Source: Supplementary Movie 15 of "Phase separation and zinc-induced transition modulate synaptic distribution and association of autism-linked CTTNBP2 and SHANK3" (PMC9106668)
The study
The authors ask how the neuron-specific protein CTTNBP2 behaves inside cells, and whether autism-linked mutations or added metal ions change that behaviour. They use purified protein, cell lysates, cultured cell lines, neurons and mice.

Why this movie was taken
It is one of a set of fluorescence recovery after photobleaching (FRAP) recordings in living COS1 cells, which have no CTTNBP2 of their own. This cell expresses CTTNBP2 carrying the M120I mutation, tagged with GFP (green, shows where the tagged protein is). No zinc or copper was added; companion movies show the normal protein and the mutant with zinc. Bright GFP accumulations are called condensates in the paper. Single panel, one confocal focal plane, 37 °C. By the stated protocol, 15 scans come before a 5 ms 488 nm laser bleach pulse on a small spot, then 385 scans at 270 ms intervals. No clock is printed. A red scale bar is at bottom right; its label is too small to read with certainty.

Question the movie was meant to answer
How does the GFP signal in and around the bleached area change over time, and what does this say about how mobile the mutant protein is?

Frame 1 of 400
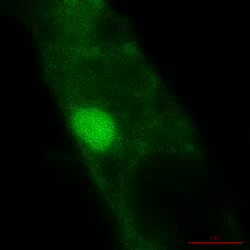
This COS1 cell is holding its M120I CTTNBP2-GFP in two pools: one dense body close to the cell edge, and a much dimmer pool through the surrounding cytoplasm. In neurons, CTTNBP2 is known to bind cortactin and microtubules and to help maintain dendritic spines. Its N-terminal region contains a coiled coil that supports self-association, and much of the rest is predicted to be disordered, a combination that often lets proteins gather into condensates through many weak contacts. COS1 cells lack their own CTTNBP2, so no normal copy dilutes the mutant's behaviour, although overexpression may favour large assemblies.

The bleach will permanently darken GFP in a small spot without removing the protein. Signal can then return only if unbleached molecules move in, from elsewhere in the condensate or from the cytoplasm. Fast return would indicate loose, liquid-like contacts; little return would indicate a gel-like or solid network.

The cell is still unbleached here. The condensate is smooth-edged, somewhat oblong and filled throughout with GFP, with no dark core, so the mutant can clearly concentrate without added zinc. A rounded outline suits a liquid origin, but shape alone cannot show whether its molecules still exchange; it could have formed as a liquid and since hardened.

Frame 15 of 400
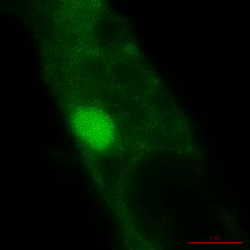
The condensate holds steady through the pre-bleach baseline, about 4 seconds by the stated scan interval. It keeps its size, oblong outline and place beside the cell edge, and its GFP signal shows no clear decline, so routine scanning is not visibly bleaching the mutant protein. A sudden loss after the pulse can therefore be credited to the pulse.

This steadiness does not mean the molecules are still. If M120I molecules enter and leave at equal rates, the condensate looks just as constant as a solid one would; only marking some of them by bleaching can separate the two.

The dilute pool also persists, with faint texture shifting slightly around rounded areas that exclude the protein. The largest, below the condensate, is probably the nucleus, and the smaller ones are probably vesicles or other organelles. This cytoplasmic pool could supply unbleached molecules, but it is so much dimmer that early refilling would probably depend more on protein already inside the condensate.

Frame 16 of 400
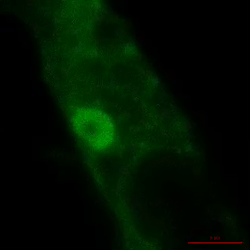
The bleach pulse has split the condensate into two optically distinct populations: darkened M120I molecules in a small spot near its middle, slightly toward the cell edge, and still-fluorescent molecules around them. The condensate keeps its outline, size and place, so the pulse destroyed fluorescence without visibly disrupting the assembly. The dark centre is marked protein, not a cavity.

The distinct hole shows that bleached and unbleached molecules had not fully mixed across the condensate by this first post-bleach scan. That still allows liquid-like movement, since even mobile proteins in a crowded condensate may need seconds to cross it. The hole's edge is graded, which could reflect the laser's own profile or some early exchange.

The surrounding ring also dimmed, while the cytoplasm changed little. Stray bleaching light probably contributed, and rapid mixing may have too, so recovery should be judged against this lowered ring, not only the pre-bleach level.

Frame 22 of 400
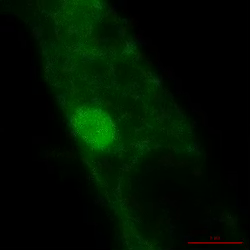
M120I molecules are mixing quickly inside the condensate, but the spot is only a little more than half refilled. About 1.6 seconds after the first post-bleach scan, roughly 60% of the contrast between spot and surroundings has gone, with the largest gains in the first four scans. A shallow, blurred dimness still marks the spot, toward the cell edge. The hole became shallower and more diffuse while the condensate kept its outline, as expected if bleached and fluorescent molecules swap places by diffusion rather than the body closing around a gap.

This argues against a rigid network: many contacts between mutant molecules probably break and re-form fast enough for liquid-like movement, even without added zinc. The rest of the condensate is the likeliest source, since the cytoplasm is far dimmer. Yet the surroundings brighten by a few percent instead of dimming, so swapping within this plane is not the whole story. Some GFP probably returned from a reversible dark state, which GFP can do within seconds (PMC4169462), and protein from other depths or the cytoplasm may add to it.

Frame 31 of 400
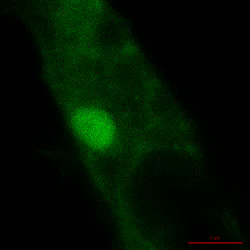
The M120I molecules keep mixing, more slowly than at first. Over these 2.4 seconds the remaining contrast between the bleached spot and its surroundings falls from about two fifths to roughly one quarter of its starting value, leaving a faint dimness toward the cell edge that now nears the scan noise. That tapering fits diffusion: as bleached and fluorescent molecules become evenly spread, less difference remains to drive net change. No sharp dark patch persists, so a large, locked fraction at the bleached site is unlikely.

If the scale bar is 5 µm, the condensate is about 4.4 µm long, and half-clearing a roughly 1.5 µm-wide spot in about a second suggests diffusion of very roughly 0.1 µm² per second. Free GFP in cytoplasm moves over a hundred times faster in other work, so the mutant is probably slowed by crowding and repeated brief binding.

The condensate as a whole also brightens by a few percent while the cytoplasm shows no matching loss, so recovery of GFP from a dark state may still contribute. The coarser grain and jump in the final scan are probably compression. The unchanged outline gives no sign of net growth or dissolution.

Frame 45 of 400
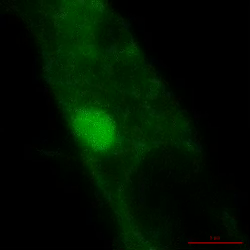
The M120I molecules are finishing the slow tail of their mixing. Over these 3.8 seconds, reaching about 8 seconds after the first post-bleach scan, the bleached spot closes most of its remaining gap and ends within several percent of its surroundings, while the rest of the condensate gains only a percent or two. The half facing the cell edge still looks slightly dimmer than the inner half. Much of that difference was there before the pulse, so a thinner part of the condensate probably explains most of it, with the last unmixed bleached protein adding a little.

Internal mixing spreads the bleached molecules but does not remove them. Regaining the full pre-bleach level would require those molecules to leave and fluorescent ones to arrive from the cytoplasm. The condensate remains about a tenth dimmer than before the pulse, so exchange across its boundary is probably slower than mixing within it, as expected when the surrounding pool is dilute.

The body slides about 0.1 µm along the cell edge toward the nucleus, if the scale bar is 5 µm, with no sign of net growth or dissolution.

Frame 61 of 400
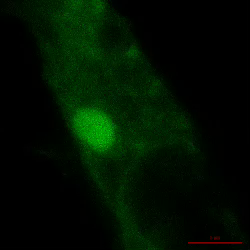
The M120I condensate has now reached its plateau: over these 4.3 seconds, reaching about 12 seconds after the first post-bleach scan, its GFP level, size and oblong outline barely change, and no bleached patch returns. The bleached spot sits only about 3% below its surroundings. The grainier signal at the end appears across the cytoplasm too, so it is probably compression rather than protein rearranging.

The half facing the cell edge still looks marginally dimmer. It was already a few percent dimmer before the pulse, so a thinner region of the condensate is probably the main cause. The small extra difference since the pulse, together with the shallow remnant at the spot, leaves room for a small, slower-moving fraction.

The cytoplasm also shows no clear gain or loss of GFP. Any exchange across the condensate boundary is too slow, or too balanced, to see here, while the stable outline fits an assembly that keeps its shape even as its molecules move.

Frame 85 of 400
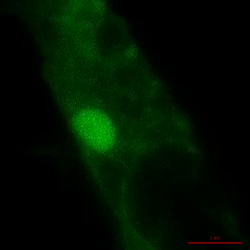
The M120I condensate stays mixed and stable: over these 6.5 seconds, reaching about 19 seconds after the first post-bleach scan, its GFP level, size and oblong outline show no clear change, and no bleached patch reappears. The side facing the cell edge is still slightly dimmer at its margin. A difference this persistent, long after the original spot filled, fits a thinner or sloping part of the condensate better than bleached protein still spreading.

The cytoplasmic pool also holds its level. Rounded areas that exclude the mutant, probably vesicles or other organelles, look a little clearer near the opposite cell edge and beside the nucleus. Slow organelle drift through the focal plane could explain this, but smoother compression could too.

With no visible gain in the condensate or loss from the cytoplasm, net transfer between the two pools must be small on this timescale, although balanced exchange would go unseen.

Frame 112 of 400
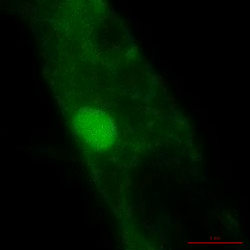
The M120I condensate remains mixed and on its plateau: over these 7.3 seconds, reaching about 26 seconds after the first post-bleach scan, its GFP level does not clearly change and no bleached patch returns. The cytoplasmic pool also stays dim and nearly steady, so there is still no sign of slow resupply across the condensate boundary.

The condensate shifts very slightly away from the nearby cell edge and from the nucleus, by only about 0.05 µm if the scale bar is 5 µm. The cell edges and a bright cytoplasmic patch at the opposite edge do not make the same shift, which argues against the whole cell or stage drifting. Cytoplasmic flow, a push from neighbouring organelles or slight tilting through the focal plane could each explain it. Its outline also becomes slightly less elongated, but a change this small is not by itself evidence of liquid behaviour; the earlier filling of the spot remains the stronger evidence.

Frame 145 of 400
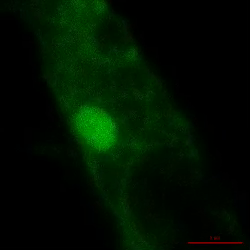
The M120I condensate stays mixed and on its plateau: over these 8.9 seconds, reaching about 35 seconds after the first post-bleach scan, its GFP level, size and oblong outline show no lasting change. It keeps creeping away from the nearby cell edge, by another 0.05 µm or so if the scale bar is 5 µm, while the edge itself stays put. The displacement is now a little over 0.1 µm since the baseline, so it looks like slow drift inside the cell rather than a brief nudge. Cytoplasmic flow or slow pushing by organelles could carry it.

Around the condensate, the cytoplasm is not frozen. The large rounded area that excludes the mutant near the opposite cell edge becomes slightly better outlined, with a rim of dilute protein along its side nearest the condensate, probably because a vesicle or other organelle is moving slowly through the focal plane. The dilute protein seems simply to fill the space around it.

The cytoplasm still shows no loss of GFP matched by a gain in the condensate. The long plateau therefore fits rapid internal mixing with little net transfer across the boundary, although balanced exchange remains possible.

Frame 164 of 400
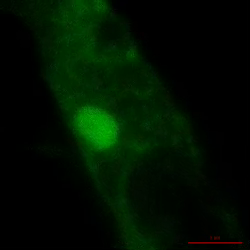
The M120I condensate stays internally mixed: over these 5.1 seconds, reaching about 40 seconds after the first post-bleach scan, its GFP level does not clearly change and no dark patch returns. The side facing the nearby cell edge remains slightly dimmer.

The condensate's drift toward the cell interior speeds up, covering about 0.1 µm here if the scale bar is 5 µm, roughly as much as in the previous quarter minute. Neither the cell edge nor the bright patch at the opposite cell edge follows, so the body is moving within the cytoplasm. Cytoplasmic flow or crowding by organelles could push it, and slight tilting remains possible. Its size hardly changes, so growth is not needed to explain this.

In the mid-cytoplasm, a faint curved rim of dilute protein now outlines a rounded excluded area, probably an organelle shifting through the focal plane. The two pools still show no visible net transfer.

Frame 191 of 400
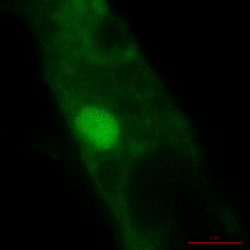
The M120I condensate stays mixed and on its plateau: over these 7.3 seconds, reaching about 47 seconds after the first post-bleach scan, its GFP level, size and oblong outline do not clearly change. The last trace of the bleached spot is now hard to tell from its surroundings. The body keeps drifting inward by a further 0.1 µm or so, bringing the total to about 0.3 µm if the scale bar is 5 µm, well beyond the variation between scans. The cell edge beside it does not move, so a gap of dilute cytoplasm is slowly widening there, probably through flow or organelles working in on that side.

The dilute cytoplasm is rearranging too. The curved rim of mutant protein in the mid-cytoplasm breaks up and fades about halfway through, leaving at most a faint speck, while the bright patch at the opposite cell edge becomes less compact. The organelle that the rim outlined has probably moved or tilted out of the focal plane, letting the soluble protein redistribute around it. A rim that disappears within seconds is unlikely to be a stable protein assembly, although compression may exaggerate its loss. The condensate does not brighten as the rim fades, so nothing suggests that this protein was drawn into it.

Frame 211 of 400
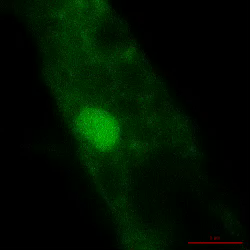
The M120I condensate stays mixed and on its plateau: over these 5.4 seconds, reaching about 53 seconds after the first post-bleach scan, its GFP level and oblong outline show no lasting change, and no bleached patch returns. The inward drift almost pauses, and the body slides slightly toward the nucleus instead, by just under 0.1 µm if the scale bar is 5 µm. The sharper grain at the end covers the cytoplasm too, so it is probably compression rather than protein rearranging.

A small, faint patch of mutant protein between the condensate and the nucleus becomes more compact and a little brighter late in the interval, but the two stay separate. It could be a tiny second assembly or just cytoplasm squeezed between organelles. Since they never touch, they offer no test of fusion, another hallmark of liquid condensates.

The flat signal has one remaining ambiguity. The cytoplasm is now about 5% dimmer than at the start, while the condensate has not dimmed since its plateau. A slow supply from the cytoplasm could be offsetting slight bleaching by the repeated scans. The nucleus has meanwhile become slightly less dark, so a small change of focus could also account for part of the cytoplasmic loss.

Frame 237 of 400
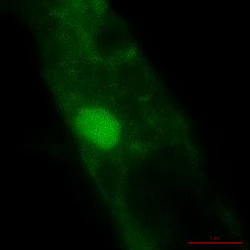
The M120I condensate stays mixed and on its plateau: over these 7 seconds, reaching about 60 seconds after the first post-bleach scan, its GFP level does not clearly change and no bleached patch returns. Its inward drift reaches its furthest point about halfway through, roughly 0.4 µm from where it began if the scale bar is 5 µm. It then holds there and slides back slightly away from the nucleus. The whole body moves without measurably shortening, so this is displacement rather than surface tension pulling in one end. The shallow indentation facing the cell edge comes and goes between scans.

In the mid-cytoplasm, a small streak of mutant protein becomes distinct about halfway through and persists, near where the earlier rim faded. It is probably dilute protein squeezed between shifting organelles, although a tiny assembly is possible. The patch between condensate and nucleus looks slightly more diffuse again, which weakens the idea that it was compacting into a second condensate. Neither patch visibly feeds the large one.

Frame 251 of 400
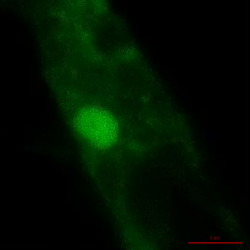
The M120I condensate stays mixed and on its plateau: over these 3.8 seconds, reaching about 63 seconds after the first post-bleach scan, its GFP level does not clearly change and no dark patch returns. The body now reverses its long inward drift, moving back toward the nearby cell edge by about 0.1 µm and as far away from the nucleus, if the scale bar is 5 µm. The small streak in the mid-cytoplasm and the cell edges do not follow. This return is faster than the outward creep that took most of a minute. The condensate is more likely being pushed to and fro by neighbouring organelles or cytoplasmic flow than carried steadily inward.

Its end nearest the nucleus also looks blunter and the outline slightly rounder. A soft, liquid-like body could relax this way, but tilt through the focal plane remains possible.

The streak shortens into a compact speck only at the end, too briefly to tell a tiny assembly from dilute protein reshaped between organelles.

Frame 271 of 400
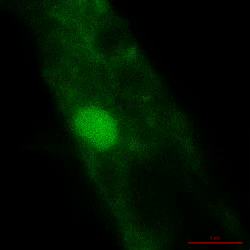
The M120I condensate stays mixed and on its plateau: over these 5.4 seconds, reaching about 69 seconds after the first post-bleach scan, its GFP level does not clearly change and no bleached patch returns. The body moves about another 0.1 µm back toward the nearby cell edge if the scale bar is 5 µm, so roughly half of its earlier inward drift has now been undone.

The slight rounding noted last time does not continue. The outline looks oblong again, with its flatter side toward the cell edge, so that change was more likely tilt or a passing deformation than surface tension steadily reshaping a liquid body. Rapid internal mixing does not require the condensate to be a sphere, since neighbouring organelles or the cell cortex could hold a soft body out of round.

The small speck of mutant protein in the mid-cytoplasm persists in place, though it looks slightly elongated again at the end. Its persistence makes a tiny assembly somewhat more plausible, but dilute protein held between organelles could look the same. It neither approaches nor visibly feeds the condensate.

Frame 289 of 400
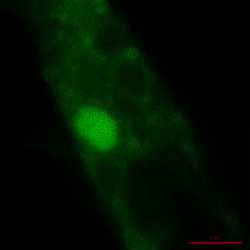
The M120I condensate stays mixed and on its plateau: over these 4.9 seconds, reaching about 74 seconds after the first post-bleach scan, its GFP level and oblong outline do not clearly change, and no bleached patch returns. Its return toward the cell edge stops, and it slides about 0.1 µm along the edge toward the nucleus if the scale bar is 5 µm.

The small speck of mutant protein in the mid-cytoplasm fades and spreads over the interval, ending as a faint, wider smear. This weakens the earlier suggestion of a tiny assembly. Dilute protein held briefly between organelles is now likelier, although a small body leaving the focal plane, or compression smoothing, could look the same. A rounded excluded area beside it, probably an organelle, looks somewhat better outlined at the end, which fits local rearrangement.

The patch between condensate and nucleus shows a more compact bright point in several scans, but it had tightened and loosened before, so it is not good evidence of a new condensate. The large condensate does not brighten as the speck fades, so nothing suggests that it took up this protein.

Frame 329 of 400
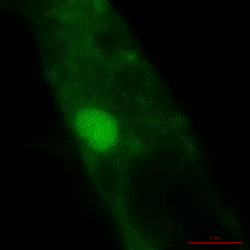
The M120I condensate stays mixed and on its plateau: over these 10.8 seconds, reaching about 85 seconds after the first post-bleach scan, its GFP level does not clearly change and no bleached patch returns. It wanders back and forth by less than 0.1 µm along the cell edge if the scale bar is 5 µm. A shallow notch facing the edge shows in several late scans, but it is no deeper than in earlier intervals, and the body as a whole becomes slightly shorter and broader. An organelle or the cell cortex may press on it there, but tilt through the focal plane or scan-to-scan variation could look the same.

The dilute cytoplasm keeps rearranging. The rounded excluded area near the opposite cell edge looks smaller at the end, and the bright patch beside it brightens slightly and shifts by nearly 0.5 µm toward the nucleus, probably as an organelle moves or leaves the focal plane. The mid-cytoplasm smear changes shape again, further weakening the idea of a stable assembly. The patch between condensate and nucleus, compact earlier, dims and spreads. Neither pool shows a net gain or loss matched by the other.

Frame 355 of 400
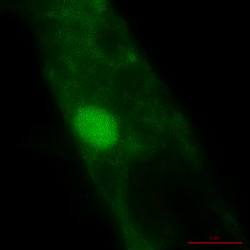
The M120I condensate is pushed along the cell edge over these 7 seconds, reaching about 92 seconds after the first post-bleach scan. It first moves slightly toward the nucleus, then slides back by roughly 0.2 µm if the scale bar is 5 µm, while the cell edge stays in place. The notch facing the edge looks shallower after the first few seconds, but the body's length, width and area hardly change. Any filling-out is therefore slight, and tilt through the focal plane could produce it, so the early internal mixing remains the stronger evidence of fluidity. The likely cause of the sliding is jostling by organelles or cytoplasmic flow. The GFP level does not clearly change and no bleached patch returns.

In the cytoplasm, the mid-cytoplasm smear fades and shifts, further weakening the tiny-assembly idea. The excluded area near the opposite cell edge stays small, with a compact bright patch still beside it, so the organelle there has probably not moved back to its earlier position.

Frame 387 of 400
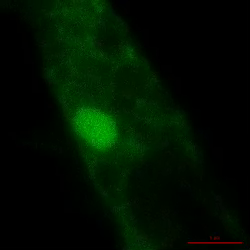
The M120I condensate stays mixed and on its plateau: over these 8.6 seconds, reaching about 100 seconds after the first post-bleach scan, its GFP level does not clearly change and no bleached patch returns. The body becomes slightly slimmer, by less than 0.1 µm if the scale bar is 5 µm, with a flatter side toward the cell edge. It keeps sliding away from the nucleus for the first few seconds, then returns, and ends slightly closer to the cell edge. Such reversals of both shape and place fit gentle to-and-fro deformation or tilt rather than lasting relaxation by surface tension.

Small, probably organelle-driven rearrangements continue in the cytoplasm. A rounded excluded area just beyond the condensate's nucleus-facing end becomes better outlined, while the patch between condensate and nucleus looks slightly more diffuse. A faint speck reappears in the mid-cytoplasm beside another excluded area, as expected if dilute protein is repeatedly squeezed between moving organelles, although a small assembly re-entering focus remains possible. The condensate shows no matching gain or loss, so net transfer between the pools still appears small.

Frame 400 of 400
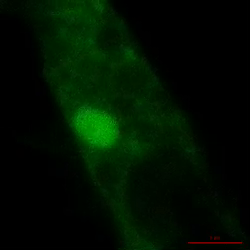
The M120I condensate ends the recording still mixed: over these last 3.5 seconds, reaching about 104 seconds after the first post-bleach scan, no bleached patch returns and its GFP level does not clearly change. The body keeps its oblong outline, and any rounding is within the variation between scans. It rests within about 0.2 µm of where it started, if the scale bar is 5 µm, so its earlier inward drift has largely been undone. The mid-cytoplasm speck hardly changes, as expected for dilute protein lodged between organelles.

Overall, a little more than half of the spot's contrast disappeared within two seconds and nearly all of it within about 10 seconds, after which the signal stayed almost flat. Most mutant molecules at that site therefore move inside the condensate without added zinc, while net exchange with the cytoplasm is too small to see. The whole condensate also brightened by about a tenth of its pre-bleach level as the spot filled, so recovery of GFP from a reversible dark state, or protein arriving from outside this plane, probably contributed. Whether M120I changes this mobility, or zinc slows it, needs the companion movies and measured recovery curves.

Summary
M120I CTTNBP2-GFP sits in two pools in this COS1 cell: a dense condensate beside the cell edge, about 4.4 by 3.2 µm if the scale bar is 5 µm, and a dilute cytoplasmic pool. Self-association through the coiled coil, plus weak contacts by disordered regions, probably holds the condensate together. Both pools were steady for about 4 seconds of baseline.

The pulse (first seen in frame 16) halved the signal of a central spot and dimmed its surroundings by about a fifth without breaking the condensate. About 60% of the contrast between spot and surroundings was gone after 1.6 seconds, about 75% after 4 seconds and over 90% after 8–12 seconds. The last few percent faded over roughly the next 40 seconds. The surroundings brightened slightly as the spot filled, so internal mixing was not the only contribution. The signal then stayed level until the end, about 104 seconds after the first post-bleach scan.

The condensate remains about a tenth dimmer in frames 45 to 400 than before the pulse, as expected if bleached molecules spread through it but few leave. The body drifted about 0.4 µm inward by frame 225, then largely returned, without lasting growth, rounding or dissolution. Dilute protein was rearranged, probably by moving organelles, and dimmed by about 6%.

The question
Largely answered for this cell. Frames 16 to 61 show the bleached spot filling within seconds, so most M120I molecules at that site move inside the condensate without added zinc, as in a liquid rather than a rigid network. The spot recovers to nearly 90% of its pre-bleach signal, or about three quarters of what it lost, and most of the missing part is shared by the whole condensate.

Two companion movies show the contrast. In the matching normal-protein cell (Movie 14) the spot regains only about an eighth of its loss after 1.6 seconds and about half by the end, with the dark hole visible for many seconds. In the M120I cell given zinc (Movie 16) the spot regains little more than a fifth and keeps its dark centre. With one cell each, and assemblies of different size and shape, this suggests rather than proves that M120I mixes faster than normal protein and that zinc locks it.

Those slow cells also argue against a GFP dark state causing all of the filling here. Their surroundings brighten too, so a dark state, or protein from other depths, probably causes part of it. The exact mobile fraction stays uncertain, because the surroundings also dimmed and display and compression distort intensity. Balanced exchange with the cytoplasm would go unseen.

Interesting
1. Molecules mix within seconds, yet the condensate stays dimmer than before the pulse, while the cytoplasm slowly dims without the condensate following. Exchange across its boundary may be slow, limited by the dilute pool or by the interface, an effect proposed for other condensates (PMC11424094). Confidence is moderate. In other condensates, half-bleaching revealed preferential internal mixing where ordinary FRAP could not prove a liquid phase (PMC9758202). The same test here, with raw intensities and a bleaching correction, would separate the two steps.

2. The condensate wanders about 0.4 µm inward over the first minute and returns faster, while the cell edge beside it stays still, and it remains oblong although its contents mix. Organelles, cortex or cytoplasmic flow may push and deform a soft body. Confidence in the movement is fairly high and in its cause low. Fast three-dimensional imaging with membrane, organelle and actin markers, before and after actin disruption, would test this.

3. A very faint, thin process extends beyond the cell edge near the condensate throughout frames 1 to 400. It slowly swings and reaches further out in this plane. It may be a filopodium or retraction fibre carrying mutant protein. Binding to cortactin is a less obvious route, since M120I weakens that interaction (PMC7654188). Confidence is low, because the signal is close to black and blocky, and it could belong to a neighbouring cell. Co-imaging membrane, actin and cortactin, with GFP alone as control, would show whether the protein is enriched there.

